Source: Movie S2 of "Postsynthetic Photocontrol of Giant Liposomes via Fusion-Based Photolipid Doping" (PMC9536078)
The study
The authors mix synthetic giant unilamellar vesicles (GUVs; no cells) with small vesicles made of photolipids, intending them to fuse, and test what light then does to the GUV membrane. The photolipid here, dazo-PC, has an azobenzene switch in both tails: UV-A drives it to the cis form, green light back towards trans.

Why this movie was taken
It tests dazo-PC delivered by charge-mediated fusion. The GUV was made unlabelled, from 95 mol% DOPC and 5 mol% anionic PA; the small vesicles held 96 mol% dazo-PC, 3 mol% cationic DOTAP and 1 mol% of the red dye TexasRed-DHPE, the only fluorescent label. Single-panel greyscale epifluorescence, 100x objective. The same light images and switches the lipids: green (510–550 nm) or UV-A (330–385 nm); a printed label names the light in use. UV-A excites the dye only weakly, so brightness is not directly comparable between lights. Frame interval and scale are not given, and no clock or scale bar is visible in the first and last frames.

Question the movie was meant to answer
Does changing the illumination alter the shape or the motion of the doped vesicle's contour, and if so how and how quickly?

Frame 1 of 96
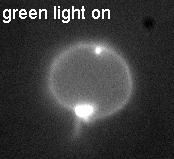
This is a cell-free giant vesicle, a single DOPC bilayer given negative charge by PA, which draws in small cationic vesicles carrying dazo-PC. If the two membranes fuse, the photolipid enters the giant vesicle's bilayer. TexasRed-DHPE started only in the small vesicles, and it now traces the whole contour, which suggests lipid transfer. Hemifusion, or a dense coat of docked vesicles too small to resolve, could look similar. The very bright mass on the membrane and the smaller spot opposite are probably clustered small vesicles or folded membrane that has not spread out. A faint strand trailing outward from the mass may be a membrane tube.

The experiment probes lipid area. In other azobenzene-lipid membranes, straight trans tails pack tightly, while bent cis tails take up more room. UV-A should therefore expand the bilayer around a nearly fixed water volume, giving it slack to deform or undulate, and green light should take that slack back.

Under green light now, dazo-PC should be mostly trans. The contour is smooth and rounded but slightly off-circular, so the membrane is probably fairly compact, with perhaps a little spare area. The haze inside fits out-of-focus membrane above and below. One frame cannot show whether the contour is fluctuating.

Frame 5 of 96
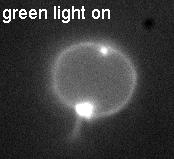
Still under green light, the vesicle shows its baseline motion: the membrane is not fully taut, and its contour flexes gently without any lasting change in size. The side away from the strand becomes bluntly angular and then rounds again, while the opposite flank looks flatter by the end. These shallow, shifting bends fit thermal undulation of a bilayer holding a little spare area, which supports the earlier suggestion of slight slack even with dazo-PC presumably mostly trans.

The vesicle body also shifts sideways, carrying the small spot with it, while the large dye-rich mass stays nearly in place. The body may therefore be pivoting about the mass, perhaps because the mass or its strand is anchored, though rolling or drift could contribute. The strand stays attached and changes its angle and visible length, as a flexible membrane tube moving in and out of focus would. With the light unchanged, none of this motion can be credited to a new photoswitch; it is the reference for judging UV-A.

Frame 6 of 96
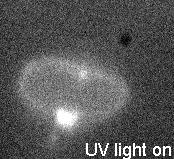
The vesicle has gone from slightly oval to clearly elongated by the first UV-A frame, as expected if dazo-PC has switched to cis and widened the bilayer around roughly fixed water volume. The long axis has grown by about a quarter, while the dye-rich mass and the small spot opposite have moved closer together. The membrane between them looks flattened or slightly waisted. This far exceeds the flexing under green light and supports photolipid in the vesicle membrane itself. For a prolate shape, about 4% extra area would suffice.

The response lies between two consecutive frames, but its real time is unknown. The whole view shifts with the light change, and measured against a dark blemish fixed in the field the vesicle has also moved by about a seventh of its length, much farther than in any green-light step, so some time may be missing here. Rotation of an already oblong vesicle is less likely to explain the change, because both marks stay on the rim, though the third dimension is unseen. The fainter contour reflects weak dye excitation, and blur and noise hide any finer undulation.

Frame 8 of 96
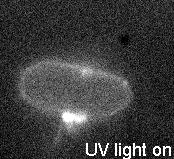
The vesicle holds its elongated form under continued UV-A and draws out slightly further, gaining roughly 5% in length over these two frames. It is now about a third longer than under green light, which needs about 5% extra area for a prolate shape. Most of the visible response had therefore appeared by the first UV-A frame, but it was probably not quite complete. A sustained shape like this is what a mostly cis dazo-PC membrane with lasting excess area should show, rather than a brief kick from the light change.

The membrane is still rearranging that slack. The shallow dent at the small spot persists for one frame, then largely smooths out, leaving a more evenly convex, tapered oval. The waist noted earlier was therefore probably a passing bend, not a step toward division. The contour looks crisper mainly because the background haze falls while the rim's own signal above it holds, so this does not show membrane gaining dye.

The dye-rich mass stretches along the rim and resolves into two touching lobes, its strand still attached. Turning, refocusing or loosening of clustered membrane could explain this; it does not by itself show new fusion.

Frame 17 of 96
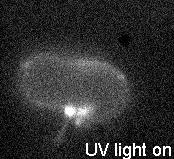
The vesicle keeps its UV-A elongation but has not settled into one rigid shape: its long axis stays within a few percent of before, while the bilayer moves its spare area around the contour. A shallow flattening or dent travels along the side opposite the dye-rich mass, toward the far end. That end narrows into a pear shape, then rounds again, while the other end broadens. These slow bends over several frames look larger than the green-light flexing and fit a low-tension, mostly cis dazo-PC membrane around a nearly fixed volume, although tilting of an asymmetric vesicle could contribute.

The rim becomes more diffuse and the small opposite spot fades into it, so the vesicle has probably moved or tilted in depth; dye loss need not be invoked. The mass's second lobe dims and then reappears beside the first, and the broadened end now bulges past it. This favours turning or refocusing of clustered membrane over progressive loosening. The strand stays attached, and nothing indicates budding or division.

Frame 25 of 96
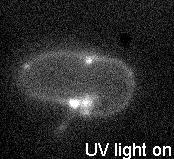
The vesicle keeps its elongated UV-A form and goes on redistributing spare membrane, with no sign of returning to the rounder green-light shape. The long axis ends at most slightly longer, within earlier flexing. The contour changes from a tilted oval to two unequal, broad bulges joined at a shallow waist, with the dye-rich mass on one side of it and the small spot opposite. The spot's side dips, partly fills and dips weakly again, so this is still a soft, low-tension bilayer exploring shapes rather than progressive constriction. Clustered membrane may locally bias where it bends, but that is a guess.

The small opposite spot sharpens gradually almost where it had faded, and a fainter spot near the narrower end becomes clearer along with the rim. This supports the earlier view that the vesicle had moved in depth rather than lost dye. The mass keeps its lobes and attached strand, so there is no visible evidence of its lipid spreading into the vesicle.

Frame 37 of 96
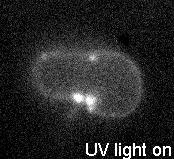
The vesicle slides from two unequal bulges into a more pronounced pear shape, as its soft, probably still mostly cis dazo-PC bilayer redistributes area and enclosed water. The narrow bulge shortens while the other becomes broader and rounder, so water has probably passed between them through the wide-open waist. The long axis swings round as this happens, but along that axis the vesicle loses only about 2% in length, within its usual flexing, and the form remains far from the green-light shape. Under unchanged UV-A, this is reshaping of existing slack rather than loss of area.

The waist keeps the dye-rich mass and opposite spot on its two flanks. It deepens, with the spot briefly drawn inward, then partly relaxes; its width ends about where it began, so no progressive pinching is visible. Its return to this site suggests more than the random passing bend proposed earlier, perhaps because clustered membrane favours bending there. The mass's lobes merge and separate again, and the strand dims, as turning or refocusing would explain.

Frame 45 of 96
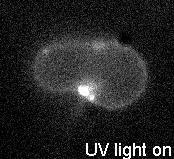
The vesicle keeps its spare area but partly opens its waist, so the soft, probably mostly cis dazo-PC bilayer is still shifting between related shapes. Its length stays within a few percent, while the gap between the dye-rich mass and the opposite spot widens by roughly a tenth or slightly more. The spot's flank evens out, but the mass's flank stays indented, leaving a lopsided bean or pear shape. This again argues against progressive pinching and fits a bend favoured by the clustered membrane, although tilt could alter the apparent waist.

The mass's second lobe quickly gives way to a diffuse glow and a small bright remnant, while the opposite spot stays sharp for longer and then blurs. Turning or movement in depth explains this better than lipid spreading, since the rim does not brighten. The mass now drifts sideways with the whole vesicle, which weakens the idea of a fixed anchor there; its strand remains intermittently visible.

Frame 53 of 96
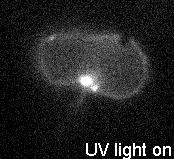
The vesicle keeps its UV-A slack and drifts as a unit, still a lopsided bean that bulges most beside the dye-rich mass. Its length changes by only a few percent and the flank opposite the mass stays flat, so the soft, probably mostly cis dazo-PC bilayer is moving within its existing range of shapes. Nothing suggests recovery toward the green-light form or constriction.

The membrane seems to open a gap in its rim near the broader end, but this is very unlikely to be a pore: a dark spot already lay just outside the contour and stays almost fixed in the field as the vesicle drifts into it, so it is probably an imaging blemish.

The mass moves along with the body, again arguing against firm anchorage there. Its small lobe merges and separates, the opposite spot blurs into the rim, and the spot near the narrower end sharpens while the strand becomes clearer. Tilt or movement in depth explains this mixed pattern better than lipid spreading.

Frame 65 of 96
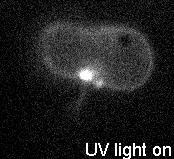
The vesicle keeps its UV-A slack and still cycles among bean and two-bulged shapes, so the probably mostly cis dazo-PC bilayer shows no recovery toward the rounder form. The flank opposite the dye-rich mass goes from flat to shallowly indented, giving two unequal bulges again, but overall length and waist width stay almost the same. The dip therefore fits slow redistribution of existing area, not new expansion or pinching, and its return opposite the mass adds modest support for a preferred bending site there.

The membrane was not open: as the vesicle drifts on, its rim passes beyond the nearly stationary dark spot and appears continuous outside it, confirming an imaging blemish rather than a pore.

The mass's small lobe dims, blurs and sits slightly farther from the main lobe, while the narrower end's spot fades, returns and fades again. Tilt or movement in depth probably explains this, though slight loosening of the cluster is possible; its strand remains attached.

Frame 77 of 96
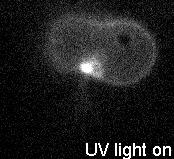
The vesicle keeps its UV-A slack and remains two-bulged, with its soft, probably mostly cis dazo-PC bilayer moving area and enclosed water between the bulges. The broader bulge first flattens along the flank bearing the dye-rich mass, then swells into a rounder form over the later frames, while overall length changes by only a few percent. The dip opposite the mass becomes more distinct midway, then softens, and the gap across the waist barely changes. This is again reversible bending rather than constriction, and it still offers no sign of a return to the green-light shape.

The narrower bulge's rim grows diffuse while the broader bulge's rim stays traceable, so the vesicle has probably tilted, which could account for part of the apparent reshaping. The mass's small lobe sharpens, then fades into a broad glow against the main lobe, weakening the earlier idea of loosening. The strand swings and blurs to a faint trace near the mass, as a flexible tube leaving focus would.

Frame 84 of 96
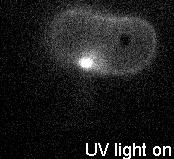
The vesicle keeps its UV-A elongation while its broader bulge slims, so the soft, probably mostly cis dazo-PC bilayer is still trading among shapes. That bulge loses roughly a tenth of its breadth, mainly on the flank beside the dye-rich mass, which becomes smoother and projects less. Overall length and the narrower bulge barely change, leaving the two bulges more nearly equal. Because enclosed water should be almost constant, the missing breadth has probably gone into depth, or the vesicle has tilted; it need not mean loss of membrane area.

The flank opposite the mass fills to an almost even convex curve midway, then dips shallowly again, while the waist width stays about the same. This is further reversible bending, not constriction.

The mass remains compact as its side glow changes form, and its strand sharpens briefly before blurring again. Both fit turning or movement in depth, with no visible lipid spreading along the rim.

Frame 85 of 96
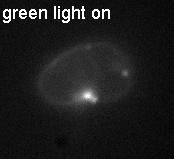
The vesicle appears under green light with much of its UV-A slack already gone, as expected if dazo-PC is switching back towards trans, with its straightened tails taking up less area around a nearly fixed water volume. The long axis is roughly 10–15% shorter, more than the drift seen under steady UV-A, and the shallow dip opposite the dye-rich mass has given way to a convex flank. The vesicle remains distinctly oval, so recovery is incomplete.

This step is probably not one ordinary frame interval. If the blemish in view is the same one as before, the vesicle has moved nearly its own length relative to it, after drifting only slightly per frame under UV-A. Its long axis has turned by about 20–30°, and its spots cannot be matched one to one. Time may therefore be missing at the switch, and turning or tilt could contribute to the shorter outline; only the match with the light change favours photoswitching.

The image is dim, so the mass is less saturated and again shows a core and side lobe. It and two smaller spots persist, so clustered lipid has not fully merged into the bilayer.

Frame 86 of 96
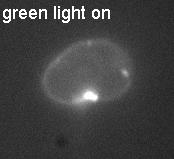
The vesicle keeps rounding up as green light probably returns more dazo-PC to trans, shrinking the bilayer's area around a nearly fixed water volume. It shortens by about another 5% and broadens across by a similar amount, while the dye-rich mass and the rim opposite move apart, reversing their approach at the UV-A switch. Paired shortening and broadening fits loss of slack better than simple shrinkage in view, though tilt could contribute. These two frames match in position and orientation, so this change is continuous. The contour remains oval and convex; the rate in seconds is unknown.

Rim, mass and the fluid outside all brighten together. A similar gradual rise follows the switch to green in the study's other dazo-PC vesicle movie, so it belongs to the light change: the lamp may be settling, or the dye may emit more as the lipid returns to trans, which is a guess. The brighter rim and glow beside the mass therefore do not show new fusion, and the mass's lobes now merge largely through saturation.

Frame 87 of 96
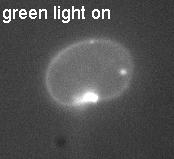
The vesicle continues to round up, but the steps are getting smaller, as expected if dazo-PC is nearing its green-light balance of mostly trans lipid and little excess area remains. It shortens by only about 2–3% while the dye-rich mass and the spot opposite move roughly 5% farther apart, and the contour becomes a smoother, evenly convex oval with no trace of a waist. The rounding is therefore spread over at least three frames, although how far lipid switching or slower membrane relaxation sets that pace cannot be told.

The spot near the formerly broader end now lies more clearly inside the outline. It probably sits on membrane above or below focus, so some turning or tilt may contribute to the apparent rounding. The background also brightens again, so the stronger rim and the side glow along the mass do not demonstrate lipid transfer; the mass itself persists.

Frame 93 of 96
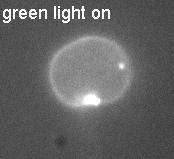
The vesicle has nearly returned to its rounded green-light form, which is what a mostly trans dazo-PC bilayer should do once its UV-A slack is used up around almost constant water volume. The contour shortens by roughly 5% more, while the span from the dye-rich mass to the opposite rim widens by about a tenth, gradually over several frames. Reversal with the light argues against lasting water loss or irreversible lipid gain as the cause of the elongation. The visible part of recovery spans about nine green frames, with its elongation fading by roughly half every one to two frames, but the two directions cannot be ranked for speed: time may be missing at both light changes, and the green image brightens over the same frames. In azo-PC vesicles stretched by an electric field, return to trans was the faster response, about 0.34 s against 0.53 s (PMC10625111).

The membrane is still not fully taut: one flank straightens, leaving the contour bluntly angular, then partly rounds again, like the baseline flexing. The spot inside the outline blurs and resharpens while the opposite spot fades into the rim, so turning in depth probably continues and may contribute some apparent rounding. The mass persists.

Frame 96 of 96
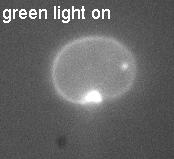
The vesicle has stopped rounding measurably and again shows only the flexing of its green-light state, so dazo-PC is probably near its mostly trans balance. Its length holds within a percent or two, while the span from the dye-rich mass to the opposite rim narrows by about 4%, no more than ordinary flexing. One flank straightens, fills and flattens again, but no waist or dent returns. The contour remains about a fifth longer than broad, much as it was before UV-A, so the original spare area is still there and the membrane is not taut.

The inner spot blurs almost completely and then resharpens, as clustered lipid moving through focus would. The mass shifts with the body and persists, so its lipid has not visibly merged.

Over this one cycle, UV-A produced a sustained, floppy elongation and green light largely reversed it. This supports functional dazo-PC in the bilayer. In other work, vesicles without photolipid showed no area change under UV (PMC10625111), but one vesicle without its own undoped control cannot prove full fusion.

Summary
This cell-free vesicle encloses a nearly fixed water volume in a bilayer whose area light can change. TexasRed-DHPE, supplied only by the small vesicles, traces the whole contour, as lipid transfer would produce. Under green light (frames 1–5), with dazo-PC presumably mostly trans, the vesicle is slightly oval and flexes gently. By the first UV-A frame (frame 6) its long axis has grown by about a quarter, and by frame 8 by about a third, while its waist has narrowed, as expected if bent cis tails widen the bilayer and create slack. Through frame 84 it stays elongated, shifting slowly among oval, bean, pear and two-bulged shapes without pinching off. When green light returns (frame 85), the vesicle is already shorter, then rounds in diminishing steps until about frame 93, as a bilayer returning towards trans should. By frame 96 it only flexes and is about as oval as at the start. Times in seconds are unknown.

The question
Changing the light clearly alters the contour's shape. UV-A elongates the vesicle mostly between frames 5 and 6 and holds it there; green light reverses nearly all of this between frames 84 and about 93. Speed cannot be settled, even in frames. The vesicle jumps relative to a fixed camera blemish at both light changes, by about a seventh of its length at 5–6 and, if the same blemish is in view, by nearly its whole length, with a turn, at 84–85. Time may be missing there. Only the later rounding (85–93) is a continuous record, and it halves roughly every one to two frames. Motion is answered partly: slow, large bends and travelling dents appear under UV-A (frames 8–84) and no dents are seen under green. Over four frames the UV-A contour changes more than in the first green period at matched noise, but the last green frames change as much, perhaps because rounding is finishing; UV noise hides fine undulations. One cycle of one vesicle, without an undoped control, supports photoswitching in its bilayer but does not prove full fusion.

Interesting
The waist repeatedly forms between the dye-rich mass and the opposite flank (for example frames 25, 37 and 65). Another dazo-PC vesicle filmed in the same study under UV-A also has dye-rich clusters at its waist, which narrows to a neck. Clustered lipid may locally favour bending, or may simply collect where the membrane bends. I am moderately unsure, because tilt changes the apparent outline. Confocal stacks of vesicles with and without clusters would test it.

The elongation recovers, but the outline may not quite: the final contour has about the same length and axis ratio as at first, yet looks about 5% narrower and its projected area is roughly 5–10% smaller. A different viewing angle or focus, residual cis lipid or slight water loss could explain this. The difference is small and its cause open. Repeated cycles and three-dimensional volume measurements would separate these.

The green image brightens over several frames after the switch, outside the vesicle as well as on it, over much the same frames as the rounding, and the other dazo-PC movie shows a similar rise. The dye may emit more as nearby lipid returns to trans, or the lamp may be settling; this is a guess. A dye-only sample without photolipid would tell.

The dye-rich mass persists through both switches, and its attached strand is seen repeatedly, though scarcely at the end. They may be unmerged small vesicles, or folded membrane and a tube that exchange area with the vesicle. Persistence of the mass is fairly certain; exchange is speculative. Bleaching the mass and tracking recovery, or separate lipid and contents-mixing dyes, would help.

